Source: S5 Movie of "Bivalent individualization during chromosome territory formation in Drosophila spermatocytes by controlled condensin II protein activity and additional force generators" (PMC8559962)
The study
The authors use time-lapse imaging of Drosophila melanogaster spermatocytes, which pair homologous chromosomes without crossovers or synaptonemal complex, to study how chromosomes are organised in the nucleus before meiosis and what condensin II proteins (Cap-D3, Cap-H2) do there.

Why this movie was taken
It follows a spermatocyte lacking normal Cap-D3 function (Cap-D3[EY00456] over the deficiency Df(2L)Exel7023) through the first meiotic division (M I), for comparison with control and Cap-H2 mutant cells. Green: Cenp-A/Cid-EGFP, marking centromeres. Magenta: His2Av-mRFP, a histone marking chromatin, with weaker diffuse signal in the nucleus. Single panel; maximum intensity projection of a spinning disc confocal stack (46 planes, 0.5 µm apart), one stack every 45 s. The printed clock (min:sec) runs from 0:00, the start of the movie, to 38:15. Scale bar 3 µm. Magenta display levels were adjusted by hand over time, so its brightness is not comparable between frames.

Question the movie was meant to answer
How do the centromeres and chromatin look, move and become distributed as this mutant cell goes through meiosis I?

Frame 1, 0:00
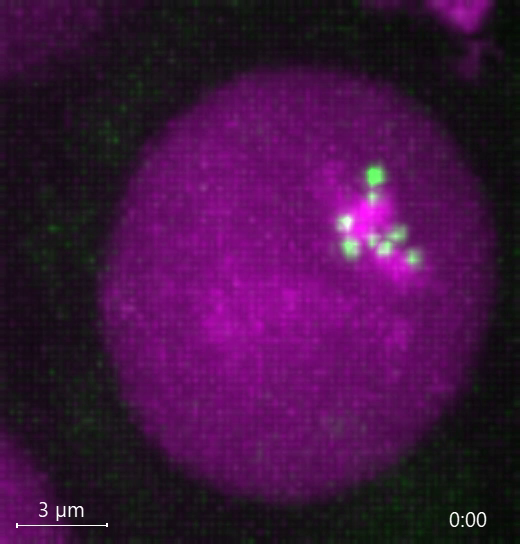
This is a Drosophila primary spermatocyte preparing for meiosis I, which must send one homolog of each pair to each pole. Males do this without crossovers or synaptonemal complex. The four pairs (X-Y, second, third and tiny fourth) rely on other linkages, including the conjunction proteins known from other work. Normally the major bivalents are sorted into separate chromatin territories, well apart near the nuclear envelope, before they condense and spindle microtubules capture their kinetochores. Condensin II is thought to drive that sorting by compacting each chromosome and disentangling it from non-homologs. With Cap-D3 function impaired, the movie tests whether the bivalents are still individualised and whether their centromeres part cleanly.

The cell is still before nuclear envelope breakdown, because diffuse His2Av fills a smooth, sharply bounded nucleus about 13–14 µm across. The densest chromatin forms one irregular, off-centre mass instead of well-spaced territories, and all the clear Cid spots lie in or beside it. I count about eight, which would match eight chromosomes with sister centromeres unresolved, although projection can merge spots. Fainter, cloudy His2Av elsewhere may be less compacted chromatin. Non-homologous chromosomes therefore probably share one cluster, but whether they are physically entangled cannot be judged until the spindle pulls on them.

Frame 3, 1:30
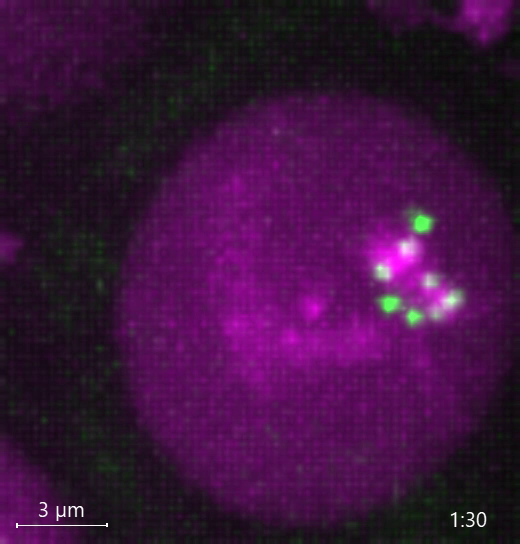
The nucleus is still closed and in late prophase, with diffuse His2Av remaining sharply bounded. Inside it, the centromere cluster rearranges as a loose group. After allowing for drift of the whole nucleus, the cluster swings about 1.3 µm, mostly sideways along the envelope and only about 0.5 µm closer to it, and its Cid spots open into a rough ring. Eight are again discernible at 1:30, supporting the earlier count. A mainly sideways swing looks more like turning of the nuclear contents, seen in projection, than a straight pull outward, although cytoplasmic microtubules acting through the envelope could drive such turning.

The dense chromatin now resolves into two lumps, each with Cid at its edges, so the mass seen earlier holds at least two partly distinct parts. Other Cid spots sit on little dense His2Av, so compaction around centromeres is uneven. Far from all Cid, faint chromatin now forms a clearer band with a small dense knot; these are probably chromosome arms gathering as they condense. The centromeres remain crowded together, and no poleward separation has begun.

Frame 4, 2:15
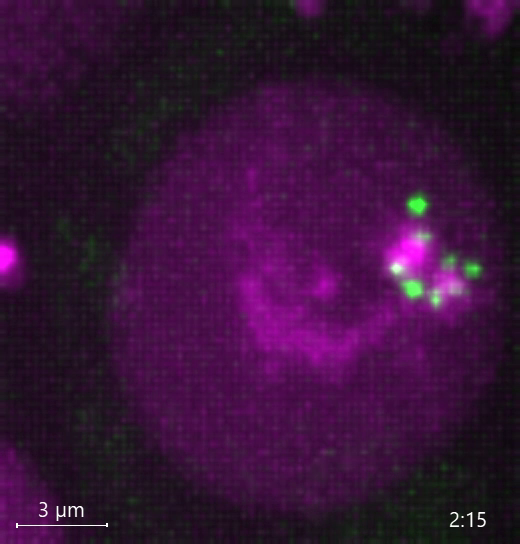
The chromosomes are still condensing in late prophase, and the weakly compacted chromatin is gathering into a more continuous structure. The diffuse band far from the centromeres has become a curved His2Av ribbon, and one end now reaches close to the centromere cluster. This supports the earlier guess that the band is chromosome arms whose centromeres lie in the cluster, although projection could make the two only seem to meet. The ribbon is still much less dense than the chromatin beside the centromeres, so compaction remains uneven.

Most of the Cid spots move together another 0.5–1 µm toward the nearby envelope, and the small chromatin knot shifts in a similar direction. That could mean the chromatin is pulled as a connected unit or that the nuclear contents are turning. About eight Cid spots remain crowded, with no separation into two groups. The nuclear edge looks softer, perhaps an early sign of envelope permeability, but diffuse His2Av is still largely confined to the nucleus.

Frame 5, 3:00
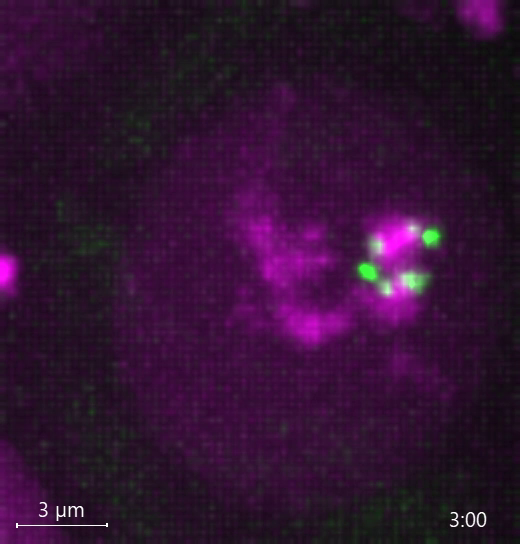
The nuclear envelope is now becoming permeable, so the cell is entering prometaphase. Diffuse His2Av has dropped towards the cytoplasmic level and the nuclear rim is fading, while neighbouring nuclei still show theirs, so the display adjustment alone is unlikely to explain it. This supports the earlier guess from the softened edge. In fly spermatocytes, other work shows that membrane layers persist around the spindle, so the barrier is probably leaking rather than vanishing.

The centromere cluster reverses course, moving about 1 µm inward and tightening. Turning or contraction of the condensing chromatin is a likelier cause than a spindle pull, because in control spermatocytes microtubules are seen inside the nucleus only three to five minutes after this loss of His2Av (PMC5957430). Six Cid spots are discernible; one is broad, so some centromeres probably overlap in projection. The denser lump keeps Cid at opposite ends, which could be one bivalent's homologous centromeres. The ribbon condenses into denser clumps that stay joined by fainter chromatin, both to one another and to the lower lump. No poleward segregation is visible.

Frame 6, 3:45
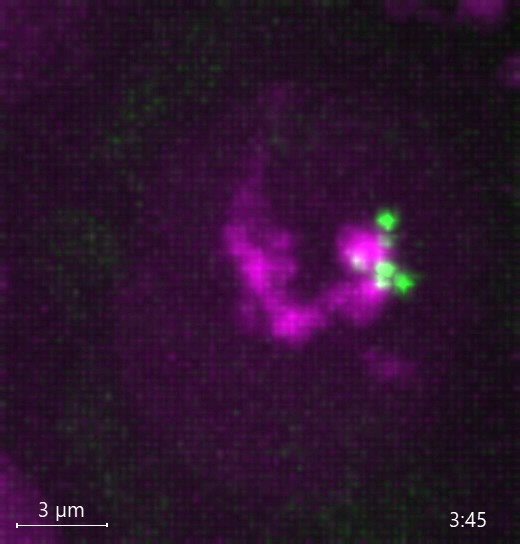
The chromosomes are now in early prometaphase, and their centromeres have been rearranged within 45 s. Five of the six discernible Cid spots form a short row, about 2 µm long, on the side of the cluster facing the nearby envelope, with most dense chromatin behind them. The loose ring at 3:00 has collapsed, and individual spots moved too far to match confidently. Kinetochores captured by microtubules from one pole would look like this, but it is early for that: in control spermatocytes kinetochores largely keep their arrangement, with only limited joint movements, for about five minutes after envelope breakdown (PMC5957430). Rolling of the condensing cluster in projection is therefore at least as likely, and no spindle marker is present.

The ribbon, clumpy at 3:00, condenses into a smoother curved band joined to the lower lump. This strengthens the idea that it is chromosome arms attached to clustered centromeres, but does not distinguish long arms of one bivalent from entangled non-homologs. The dense knot seen beside the ribbon at 1:30–2:15 is no longer separate and has probably joined it, while a different faint, Cid-free knot lies apart below the lower lump. Diffuse His2Av now marks the nucleus only faintly, which fits continued envelope leakage. No poleward separation is visible.

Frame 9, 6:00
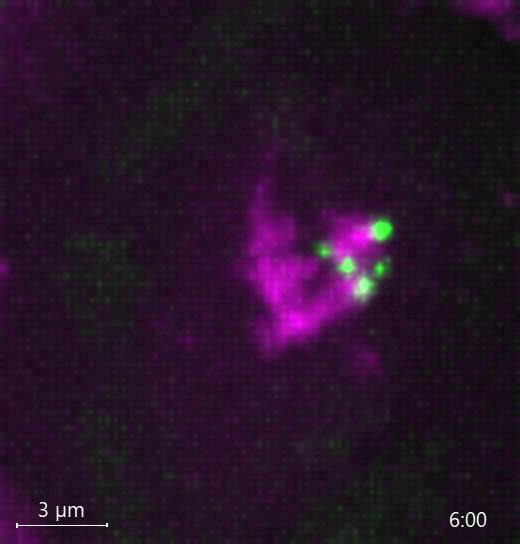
The bivalents are still being rearranged in early prometaphase, and their centromeres now leave the short row they formed at 3:45. By 4:30 one small Cid spot sits on the inner side of the upper lump, and by 6:00 it lies about 2 µm from the bright Cid at that lump's outer end, with stretched chromatin between them. This could be one bivalent whose homologous centromeres are starting to be pulled towards opposite poles, or simply the cluster turning in projection; only about three minutes after envelope breakdown, when kinetochores are just beginning to meet microtubules in control cells (PMC5957430), turning may be the simpler reading. Either reading weakens the idea that all these kinetochores stay held by one pole. Only five clear spots remain; the bright outer one probably contains at least two overlapping centromeres.

The arm chromatin draws about 0.5–1 µm nearer the centromeres, turning the open curve into a compact V still joined to the lower lump. Condensation could shorten it this way, possibly helped by early spindle forces. It remains one connected mass rather than separate bivalents, consistent with entanglement but not proof. The centromeres have not split into two poleward groups.

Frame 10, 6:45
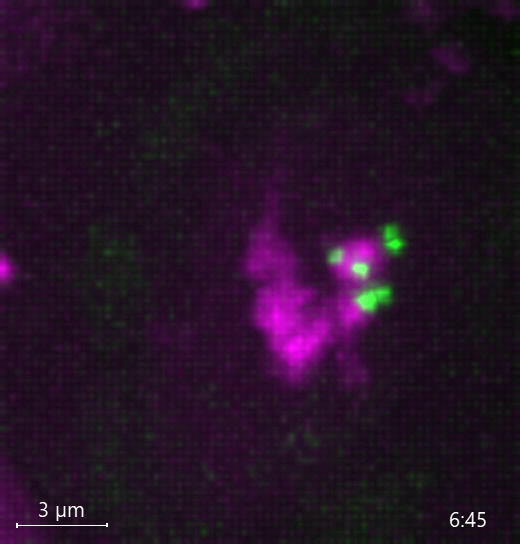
The bivalents are still in prometaphase, with centromeres shifting only locally. The bright outermost Cid signal resolves into two touching spots, supporting the earlier guess that it held at least two centromeres, though whether they are homologs, non-homologs or parted sisters is unclear. The pair now projects slightly beyond the dense chromatin, as kinetochores pulled ahead of their chromosome would, or as the tiny fourth chromosomes might. Six spots are discernible.

The inner and outermost Cid stay about 2 µm apart while the upper lump rounds up. This gives no sign of growing tension and weakens the idea that this bivalent is being stretched between poles.

The arm mass shifts up to about 1 µm, more than the centromeres, and its link to the lower lump thins. The connection may be stretching, or the cluster may be turning in projection. The Cid-free knot lies closer, with only faint chromatin between it and the lower lump. The centromeres still form one group, without poleward segregation.

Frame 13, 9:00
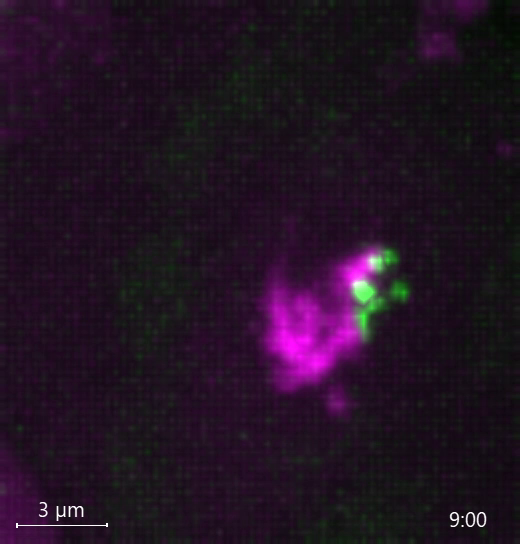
The chromosomes remain in prometaphase, and their centromeres gather again on the envelope-facing side, with the arms trailing behind. The inner Cid spot on the upper lump approaches its neighbour and by 8:15 the two appear as one bright spot, which persists. Another Cid signal draws outward, about 1 µm beyond the dense chromatin by 9:00, with faint Cid behind it, while the lowest spot lengthens into a streak. Kinetochores pulled mainly toward one pole could produce this, so the one-pole reading, weakened at 6:00, regains support; rolling of the cluster and overlap in projection remain possible.

The arm mass shortens by roughly 1 µm and draws toward the centromeres. Its link to the lower lump broadens again, so the thinning at 6:45 was not the start of separation. Both lumps and the arms now appear as one continuous cup, consistent with entangled bivalents but not proof. The Cid-free knot becomes clearer and stays apart. No centromeres have moved toward an opposite pole.

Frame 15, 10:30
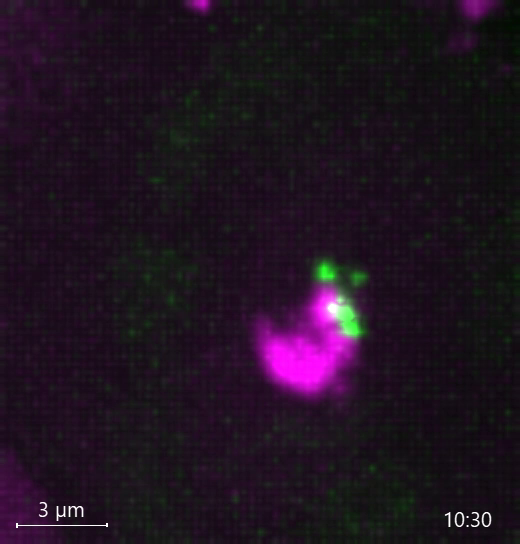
The bivalents are still in prometaphase. Their centromeres now move back away from the nearby envelope as the chromatin draws into a tighter mass. Most Cid spots travel about 0.5–1.5 µm inward, mainly after 9:45, and those nearest the upper lump move farthest, so the cluster also turns. Microtubules from a second pole beginning to pull could do this, but so could turning or drift of the whole group. The centromeres stay together on one side of the chromatin, which still favours a mostly one-pole pull.

At the upper lump, Cid projects clear of dense His2Av by 9:45 and stays so, consistent with a kinetochore leading its chromosome or with weakly visible fourth-chromosome chromatin.

The arms shorten into a compact crescent continuous with both lumps, probably through further condensation; the adjusted display may hide internal gaps. The Cid-free knot now meets its edge, at least in projection. No bivalent has come free, and no homologous centromeres have parted towards opposite poles.

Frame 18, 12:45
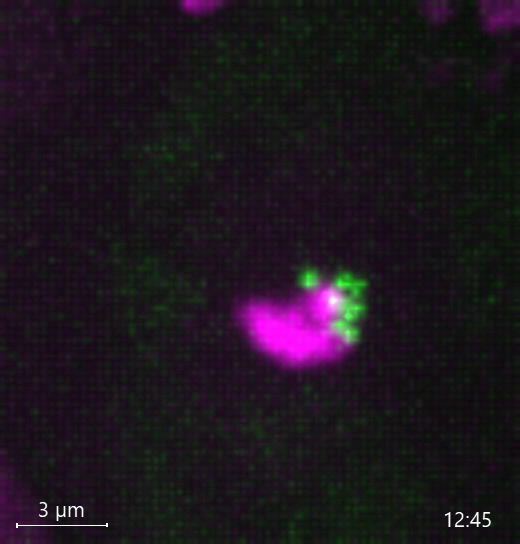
The bivalents are still in prometaphase, and their crowded centromeres spread apart locally without splitting into two poleward groups. Between 12:00 and 12:45 the fused Cid bar breaks up into separate spots, which with the faint outer spot form an arc about 2 µm long around the upper lump. About seven are now discernible, again close to the original eight, so the low counts in between probably reflected overlap, and sister centromeres are probably still together. Separate microtubule bundles pulling on individual kinetochores could spread them, but a rolling cluster would also reveal hidden spots.

The arm mass swings about 1 µm, so it now lies beside the centromeres as a flatter, broader crescent, still continuous with the upper lump. This happens by 12:45, though its start is uncertain because the 11:15 image repeats 10:30. The Cid-free knot is no longer distinguishable, so it has probably merged into the mass or is hidden by it. Centromeres on one side and trailing arms on the other still favour a mostly one-pole pull, with no bivalent freed.

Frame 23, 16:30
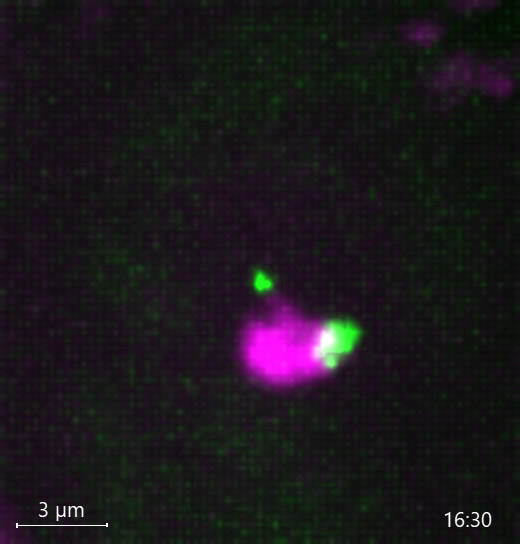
The chromosomes are still in prometaphase, and one Cid focus now pulls steadily away from the other centromeres, the clearest sign so far of force in a second direction. The isolated spot at the upper lump at 12:45 goes from about 1.7 to 3.1 µm from the main Cid cluster, too steadily for flicker. By 16:30 it leads a faint His2Av tongue drawn out from the mass, as a kinetochore under tension would. One bivalent may be starting to bi-orient, although its partner centromere cannot be identified and rotation could add to the apparent separation.

The remaining centromeres pack into one bright group at the mass's edge, probably still held mainly toward one pole. The one-pole reading therefore needs amending: at least one centromere has escaped it. The split looks very unequal, though overlap prevents counting.

The arms compact into a rounder mass that stays continuous with the centromere group and the tongue. This fits persistent linkage or entanglement; no bivalent has visibly come free, and anaphase has not begun.

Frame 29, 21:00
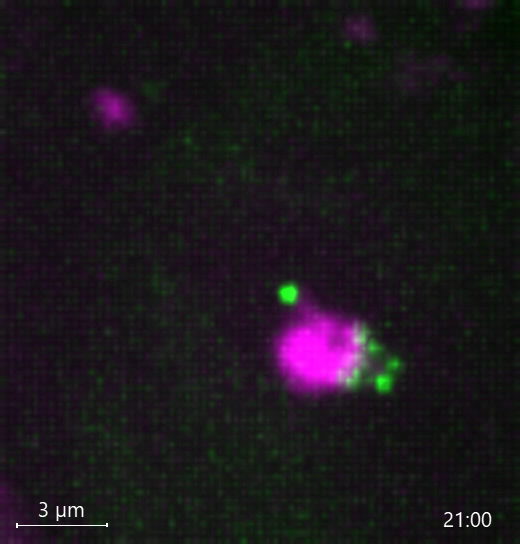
The chromosomes are still in prometaphase, and the lopsided two-way pull persists without separating them. The lone Cid focus still leads a His2Av tongue but stops advancing: it keeps about 2.2 µm from the centre of the chromatin mass, which drifts with it. Its lasting position supports a genuine attachment toward a second direction, probably held in check by the linked mass.

On the other side, the packed centromeres loosen. A bright Cid signal moves ahead by 18:45, and by 21:00 the group has opened into roughly five to seven small spots, the farthest about 1 µm beyond dense chromatin. Separate microtubule bundles may be pulling kinetochores outward; the outer spots could also carry weakly visible fourth chromosomes, or include parted sister centromeres. This supports an unequal split, with most centromeres facing one pole. The two sides now lie more nearly opposite across the mass, about 135° apart versus 105°, as in an aligning spindle, though tilt could contribute.

The arms remain one rounded mass, so no bivalent is resolved and anaphase has not started.

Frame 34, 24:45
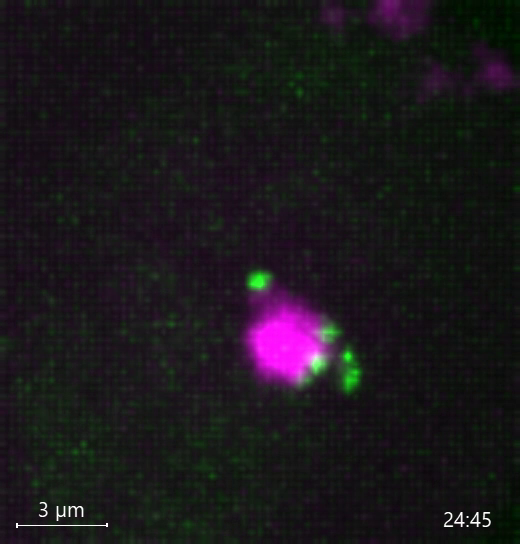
The chromosomes stay in prometaphase, with the unequal two-way pull at a near standoff. The lone Cid focus remains about 2.2 µm from the centre of the chromatin mass, and both shift together by about 1 µm, most likely because they are physically linked or the whole spindle is drifting. The His2Av tongue broadens into a cone reaching toward this focus, as chromatin drawn out by its kinetochore would, though the adjusted display could reveal more faint chromatin.

On the opposite side, the loosened centromeres sort into two tiers. Two or three Cid signals stay at the edge of the dense chromatin, while others form a bar about 1.3 µm long beyond it, with a clearer gap by 24:45. The bar has hardly moved farther from the mass centre, so this is probably local regrouping rather than anaphase. Kinetochores ahead of stretched chromatin or weakly visible fourth chromosomes could explain it. The mass remains unresolved, consistent with the bivalents still being linked.

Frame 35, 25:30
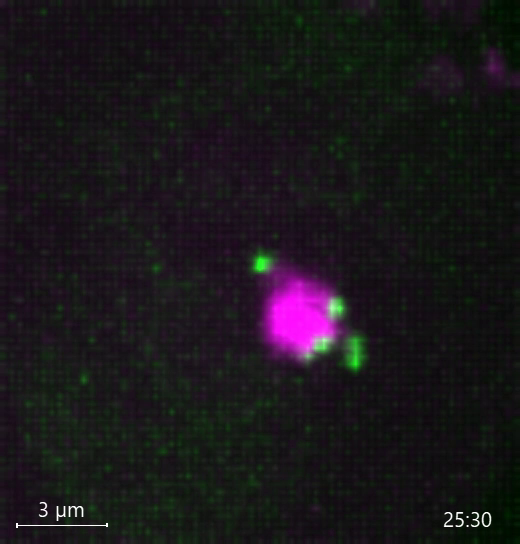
The chromosomes are still in prometaphase, and the unequal standoff holds: the whole assembly moves about 0.6 µm or slightly more, without its centromeres separating further. The lone Cid focus and the outer Cid bar on the opposite side shift in the same direction by nearly the same amount and stay about 4.2 µm apart, while the chromatin mass travels with them. Anaphase would lengthen that distance, so this is more likely drift of the spindle or cell carrying linked chromosomes.

The two-tier arrangement also persists, with Cid spots at the edge of the dense chromatin and the bar beyond it, so the sorting seen at 24:45 was not momentary. Faint His2Av juts from the mass toward the bar, consistent with thin chromatin trailing those kinetochores, though it is near the limit of visibility and the weakly labelled fourth chromosomes remain an alternative. The arms stay in one unresolved mass.

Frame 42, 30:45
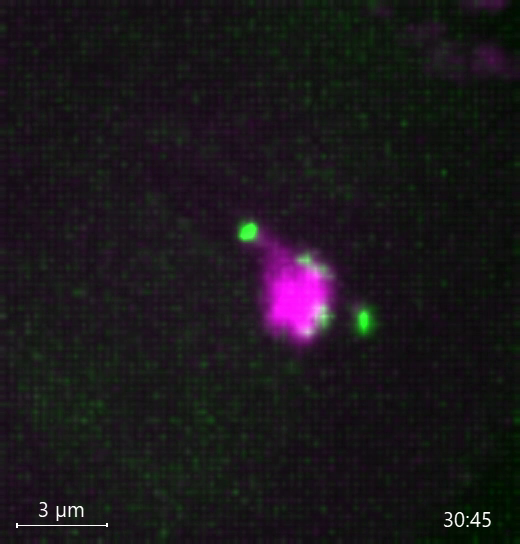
The chromosomes end the 25:30 standoff with a stronger two-way pull, possibly heading into anaphase. The lone Cid focus and the outer Cid group first draw slightly together, to about 3.9 µm at 28:30, then part steadily to about 4.8 µm by 30:45. The outer centromeres step away first, by 29:15; the lone focus then advances from about 2.2 to 2.7 µm from the mass centre, stretching its His2Av tongue into a narrow thread. That fits chromatin under tension between a moving kinetochore and a linked mass, though spindle tilt could add to the distance.

The outer bar shortens to one compact focus, perhaps because its centromeres gather near a pole or overlap end-on. A weak His2Av strand reaches toward it until about 27:00; by 30:00 the focus keeps only a faint patch of its own with a dim gap before the mass. These centromeres may therefore carry little chromatin, as fourth chromosomes would, or lead a strand stretched too thin to follow. Roughly four Cid spots, in two groups, stay on the edge of the dense chromatin facing that focus. Most centromeres thus remain with the mass, which stays unresolved; this still fits entanglement, and bulk segregation has not begun.

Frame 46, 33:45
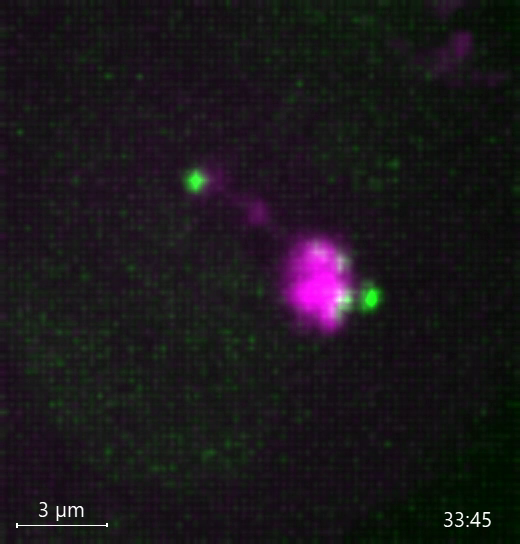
The cell now appears to enter anaphase I, but it divides its chromosomes very unequally. The lone Cid focus runs poleward, from about 2.7 to 5.3 µm from the mass centre, gaining little by 31:30 and then roughly 1 µm per minute. Its steady, accelerating run far exceeds the earlier drift and supports the anaphase suggested at 30:45. In fly males anaphase I begins when separase cleaves UNO, part of the homolog conjunction (PMC7529252); loss of that link could have released this centromere, though conjunction is not visible here.

The chromatin mass moves the other way as one unit, closing about 0.5 µm on the outer Cid focus, with its four or so Cid spots on the leading side. Nearly all the chromatin therefore seems bound for one pole, probably because bivalents remain entangled or most kinetochores attached there.

The His2Av thread thins to a beaded strand, very faint where it meets the mass. This looks like an anaphase bridge, with chromatin stretched between a departing centromere and arms still caught in the mass. Whether it has broken is unclear under the adjusted display.

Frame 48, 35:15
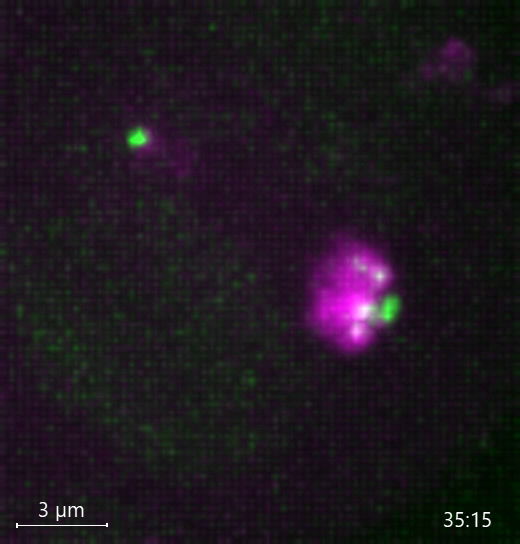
Anaphase I is now well under way, and the unequal division is becoming fixed. The lone Cid focus roughly doubles its earlier pace: its distance from the outer Cid focus grows from about 7.0 to 10 µm, at a steady 2 µm per minute. The chromatin mass moves about 1.2 µm the opposite way, closing on the outer focus, so both poles are pulling.

The chromatin bridge has probably parted. No His2Av strand is detectable between the two sides at 34:30 or 35:15, and a wisp about 2–2.5 µm long stays behind the lone centromere without clearly shortening, so no recoil is evident. A thread too thin to see under the adjusted display remains possible. The wisp holds only some 3–6% of the chromosomal His2Av, less than an average homolog's share but probably more than a tiny fourth chromosome, whose bivalent this marker hardly reveals (PMC6538143). A larger chromosome torn, or freed with few of its arms, would fit, though the display makes the fraction rough.

The mass keeps four or five Cid spots on its leading side, and the outer focus lengthens, perhaps holding two centromeres. Nearly all the chromatin still travels together.

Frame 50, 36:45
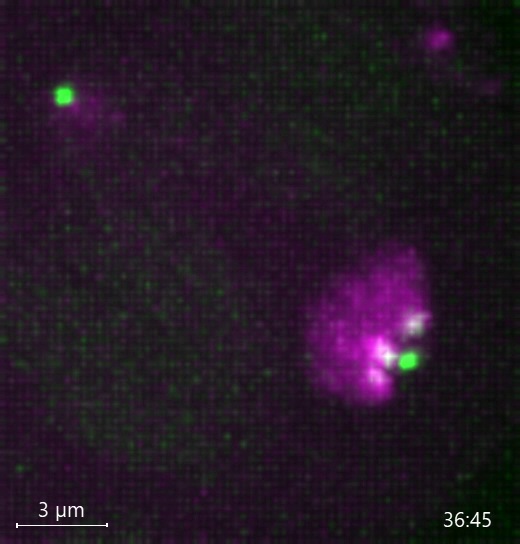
Anaphase I continues and the two sides separate still faster, probably with spindle elongation now adding to chromosome-to-pole movement. The lone Cid focus and the outer one go from about 10 to 11.6 µm apart by 36:00, then to about 14.4 µm, nearly doubling the pace. In that last step each moves about 1.8 µm, and the outer focus keeps about the same spacing from its neighbouring centromeres, as if that whole pole were shifting. Its path is partly sideways, so the spindle may also be turning.

The lone centromere still trails a faint wisp of His2Av, with no visible bridge, which fits a small amount of attached chromatin having separated completely.

By 36:45 the mass has spread from roughly 3 × 4 to 4 × 5.5 µm and looks less dense: its centromere-bearing side advances while its rear edge lags. Trailing arms, early decondensation or turning of the mass could explain this. It remains undivided, with nearly all chromatin at one pole.

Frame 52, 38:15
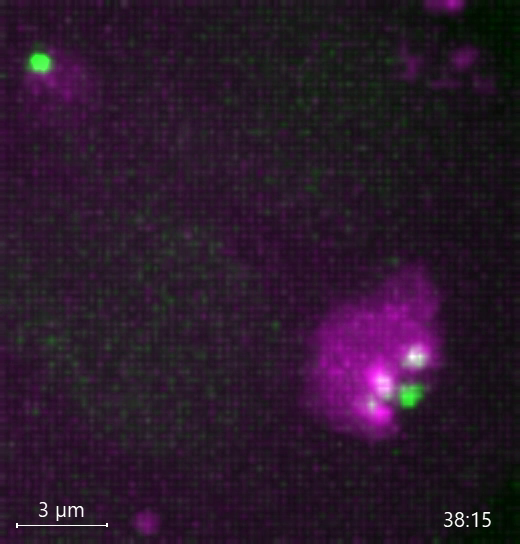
The cell is finishing anaphase I and probably entering telophase, with its lopsided division now essentially complete. The lone Cid focus and the outer one move from about 14.4 to 16.5 µm apart, shifting about 1.3 and 1.1 µm respectively. This averages about 1.4 µm per minute, against nearly 4 in the previous step, so separation is slowing; the 37:30 image repeats 36:45 and hides the exact course.

The chromatin mass moves with the outer centromeres and becomes broader and smoother, which favours early decondensation, while dense His2Av persists around the centromeres, probably as pericentromeric heterochromatin. The outer focus broadens into two lobes, supporting at least two centromeres there, beside three or so spots in the mass.

The lone centromere keeps only a faint, diffuse His2Av cloud and no visible bridge. Instead of four homologs per pole, nearly all the chromatin has gone to one side. That fits unresolved linkage between bivalents when Cap-D3 is impaired, though predominantly one-pole attachment may also have contributed.

